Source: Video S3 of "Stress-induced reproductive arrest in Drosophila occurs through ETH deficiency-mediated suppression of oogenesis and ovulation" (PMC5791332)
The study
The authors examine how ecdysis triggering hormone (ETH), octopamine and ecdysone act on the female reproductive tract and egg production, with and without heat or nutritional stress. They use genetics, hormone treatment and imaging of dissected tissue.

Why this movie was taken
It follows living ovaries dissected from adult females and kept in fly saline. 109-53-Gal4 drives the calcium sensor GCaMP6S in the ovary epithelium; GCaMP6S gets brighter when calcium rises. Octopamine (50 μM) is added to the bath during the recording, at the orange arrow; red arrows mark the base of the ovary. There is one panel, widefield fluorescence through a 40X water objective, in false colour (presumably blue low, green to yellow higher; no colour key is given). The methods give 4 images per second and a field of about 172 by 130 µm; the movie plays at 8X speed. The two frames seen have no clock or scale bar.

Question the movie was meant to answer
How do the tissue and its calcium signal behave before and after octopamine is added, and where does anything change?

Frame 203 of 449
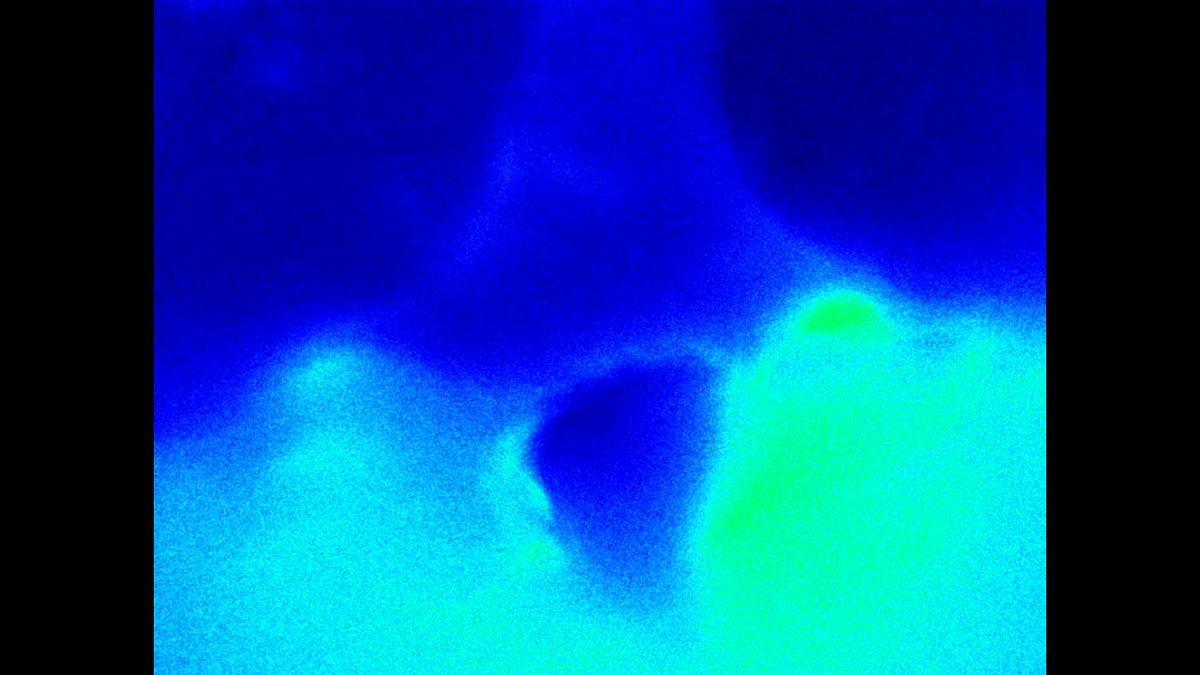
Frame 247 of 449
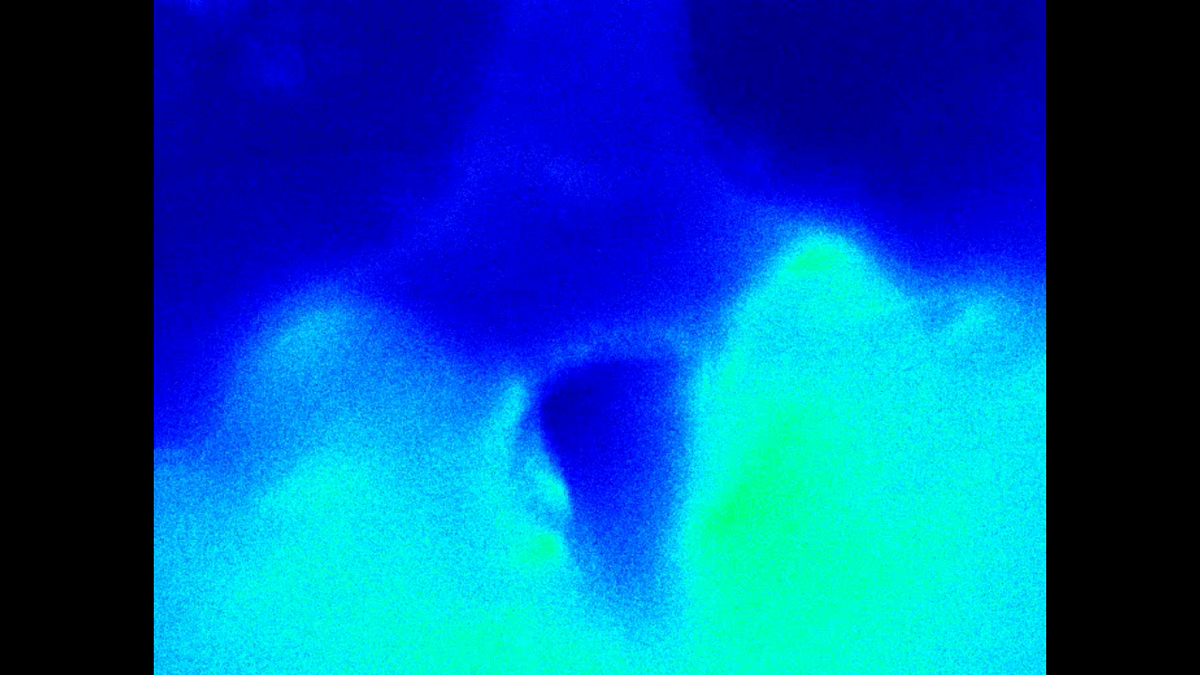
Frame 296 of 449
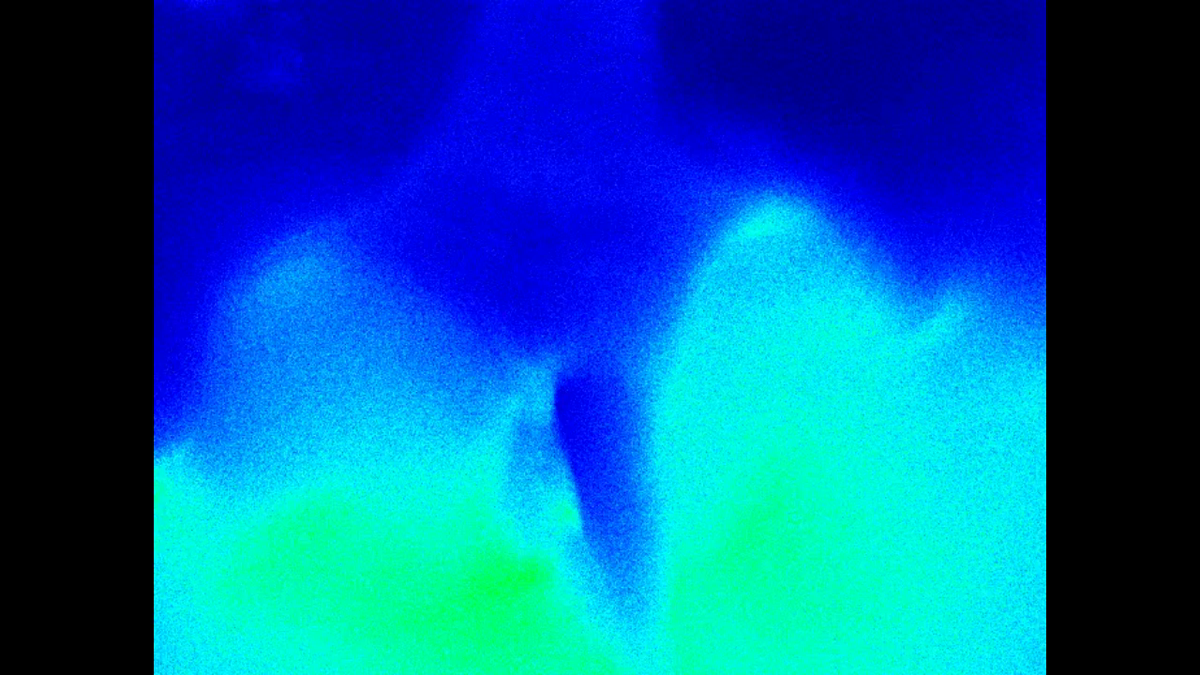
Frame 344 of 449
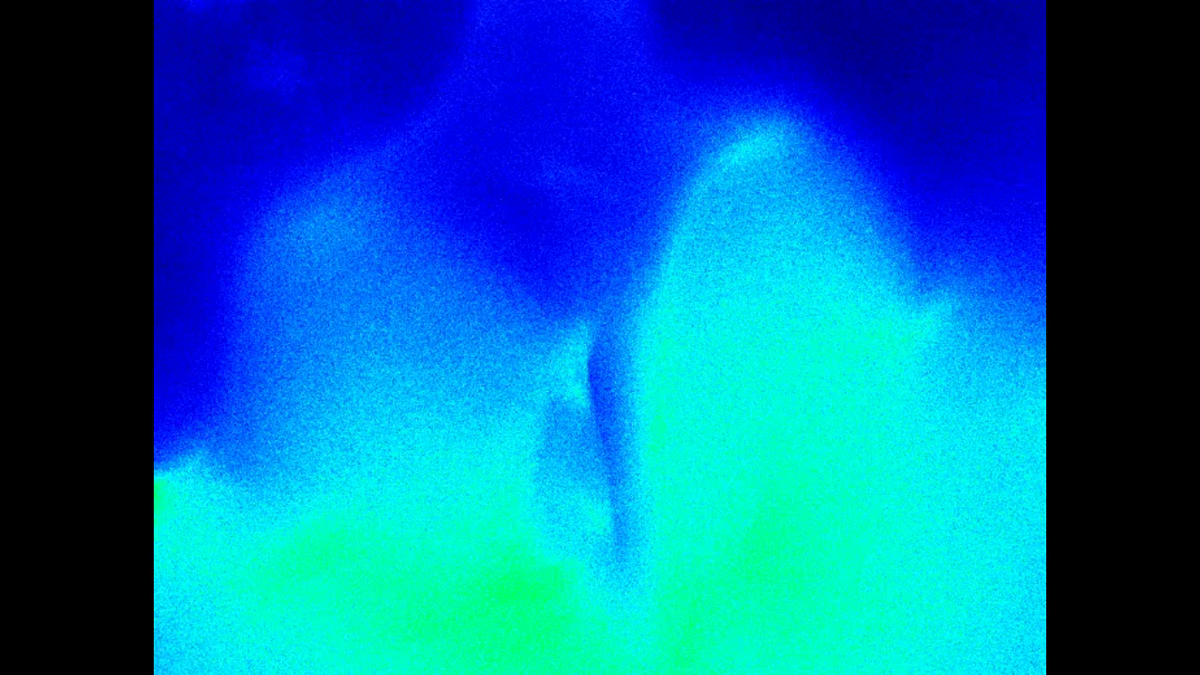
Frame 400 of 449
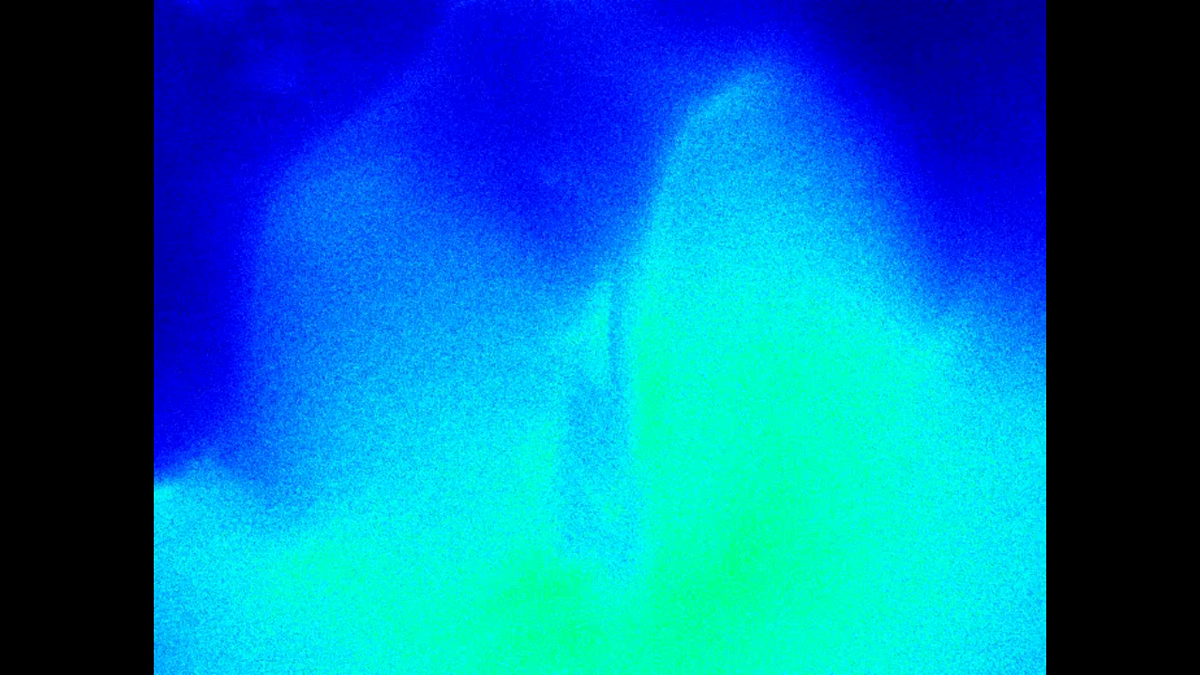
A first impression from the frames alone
The two lobes run separate calcium programmes in one bath: spaced bursts on one side, near-continuous spiking on the other. Seen: after octopamine the shoulder lobe and the opposite lobe fire at different times (opposite lobe bright at 180 and 231 while the shoulder lobe is not). The opposite lobe then stays raised and flickering from about 250, while the shoulder lobe keeps making discrete bursts. Established: in other work octopamine strengthens contraction of isolated ovaries. Inference: both sides receive the same drug, so different modes suggest local pacemakers, different starting excitability or stretch, or unequal drug access. The background does not predict left-right independence. It could let each ovary deliver eggs on its own schedule.

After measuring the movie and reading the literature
Two ovary lobes pulse separately in one bath
In one dissected fly reproductive tract bathed in octopamine, the calcium pulses of two neighbouring lobes, probably the bases of the two ovaries, were almost unrelated in time: one kept firing in spaced bursts while the other, after two bursts, spiked with hardly a pause; in a second movie, with another hormone, two lobes fired together.

First, the limits. Near-independent lobes appear in 1 of 2 calcium movies. In the other (Video S4, ETH) the lobes fire together, fast r about 0.9. Whole-ovary movies S1 and S2 could not decide, because the ovaries are mechanically linked. No vehicle control or second octopamine calcium movie of the ovary base is available.

A fly has two ovaries that feed one common oviduct. This movie most likely shows the junction: a duct at the top, two arms, and a dark gap between two bright lobes. That the lobes are two ovaries is inferred from the shape and Fig. 3a.

What the reader saw is there. Before octopamine both lobes are nearly quiet. After it, the right lobe fires 7 bursts starting at frames 160, 197, 231, 264, 310, 352 and 400. The left fires two (174-187, 222-237) and then spikes with little pause from 251 to about 412. Between 250 and 410 the left is in the spiking state 96% of the time and the right 39%. In the right lobe's gaps its fast signal drops near its pre-drug level while the left's stays high. One detail is wrong: at 231 the right lobe is starting a burst.

Regions within a lobe agree at r = 0.91-0.99; the two lobes at 0.08-0.22. The larger value is significant (p = 0.008), so slight coupling or scattered light remains. The fronts retreated after onset in 7 of 8 discrete bursts and advanced in all 6 quiet gaps measured, but the left also advanced throughout its long train.

"Separate programmes" says more than the data can. The long left train is itself modulated into six raised periods, left intervals shorten before it and right bursts lengthen later, and a single trace in Fig. S1C goes from short bursts to a long train. The simplest account is two generators of one kind at different excitability. Uneven drug access, egg stretch and octopamine as cause are untested.

The source text passages and figures I checked (Figs. 2, 3 and S1) plot one trace per drug and do not compare sides. Middleton et al. 2006 already describes independent myogenic bursting in the isolated tract, including near-continuous and bout-wise ovarioles side by side. What remains new is a calcium record of different timing in two ovary-base lobes under octopamine, in one preparation.

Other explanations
1. Same burst programme on both sides, differing in degree: the long left train is fused bursts as excitability or egg load rises. About 50%, and compatible with the best explanation. For: left intervals shorten (48, then 29 frames); right bursts lengthen (about 12 frames early, 30 or more later); the left train is still modulated into 6 raised periods; Fig. S1C has short bursts and then a long train in one trace. Against: nothing direct. This undercuts the phrase "separate programmes".

2. Uneven octopamine access. About 15%. For: small volume pipetted in, onsets differ (160 against 174). Against: the side that starts first stays bursting, and the difference lasts to about frame 410. Not excluded.

3. Weak coupling between two oscillators and not full independence. About 25%. For: fast r = 0.22, p = 0.008, and synchrony in S4. Against: the correlation is near what scattered light could give, and 0.08 (n.s.) at 130-250.

4. Optical artefact (motion, focus, scattered light, colour scaling) as the whole explanation. About 5%. Against: dark background does not spike, each lobe is internally coherent, and the same measure finds r about 0.9 in S4. Amplitudes mix calcium with motion and focus and should not be compared between sides.

5. One sheath with a fixed phase lag. Below 5%. Level correlation over +/-15 frames peaks at about 0.28 (130-449) and -0.36 (249-449); burst counts differ.

6. Spontaneous activity, not an octopamine effect. About 15%. The pre-drug record is only 120 nearly quiet frames; no vehicle movie; pre-drug bursts occur in Fig. S1C.

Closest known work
Nearest: PMC1526757 (Middleton et al. 2006, BMC Biol), opened by passages and one 12,000-character stretch. Same: isolated Drosophila tract; ovarioles, peritoneal sheath, oviduct and spermatheca contract mostly independently; some ovarioles move almost continuously and others in bouts within one ovary; sheath bouts every 0.3-2.5 min; octopamine raises amplitude. Different: motion, not calcium; the parts I read do not compare left and right sheaths under octopamine; octopamine did not change contraction or bout frequency there. Left as new: a calcium record, in one preparation, of two ovary-base lobes with different burst timing under octopamine.

PMC10917510 (G3 2024), opened by passages. Counts lateral oviduct contractions as a decrease in distance between the ovaries; the passages found report no per-side timing. It cites Deshpande et al. 2022 on bath octopamine and Octβ2R; two searches did not find that paper and I did not read it, so it could hold a nearer result.

PMC9450890 (independently paced calcium oscillations in fly gut), not opened, title and abstract opening only: similar idea, other organ.

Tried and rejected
Fixed-lag cross-correlation between lobes: no strong peak. Strict alternation: not significant, p about 0.10. A bump at frames 30-60 in the left medial region was the red arrow overlay. Brightness at 129-130 after the flash: the background also decays there, so not counted as a response. Matching Fig. 3d to this movie: timing does not fit. Whole-ovary motion in S1 and S2: too mechanically coupled to test independence. A simple rule "contract in bursts, advance in gaps": fails for the left's long train and late in one right burst. A guessed PMC id for Deshpande 2022 was an unrelated paper. Which firing mode moves eggs better: not separable, both lobes advance.

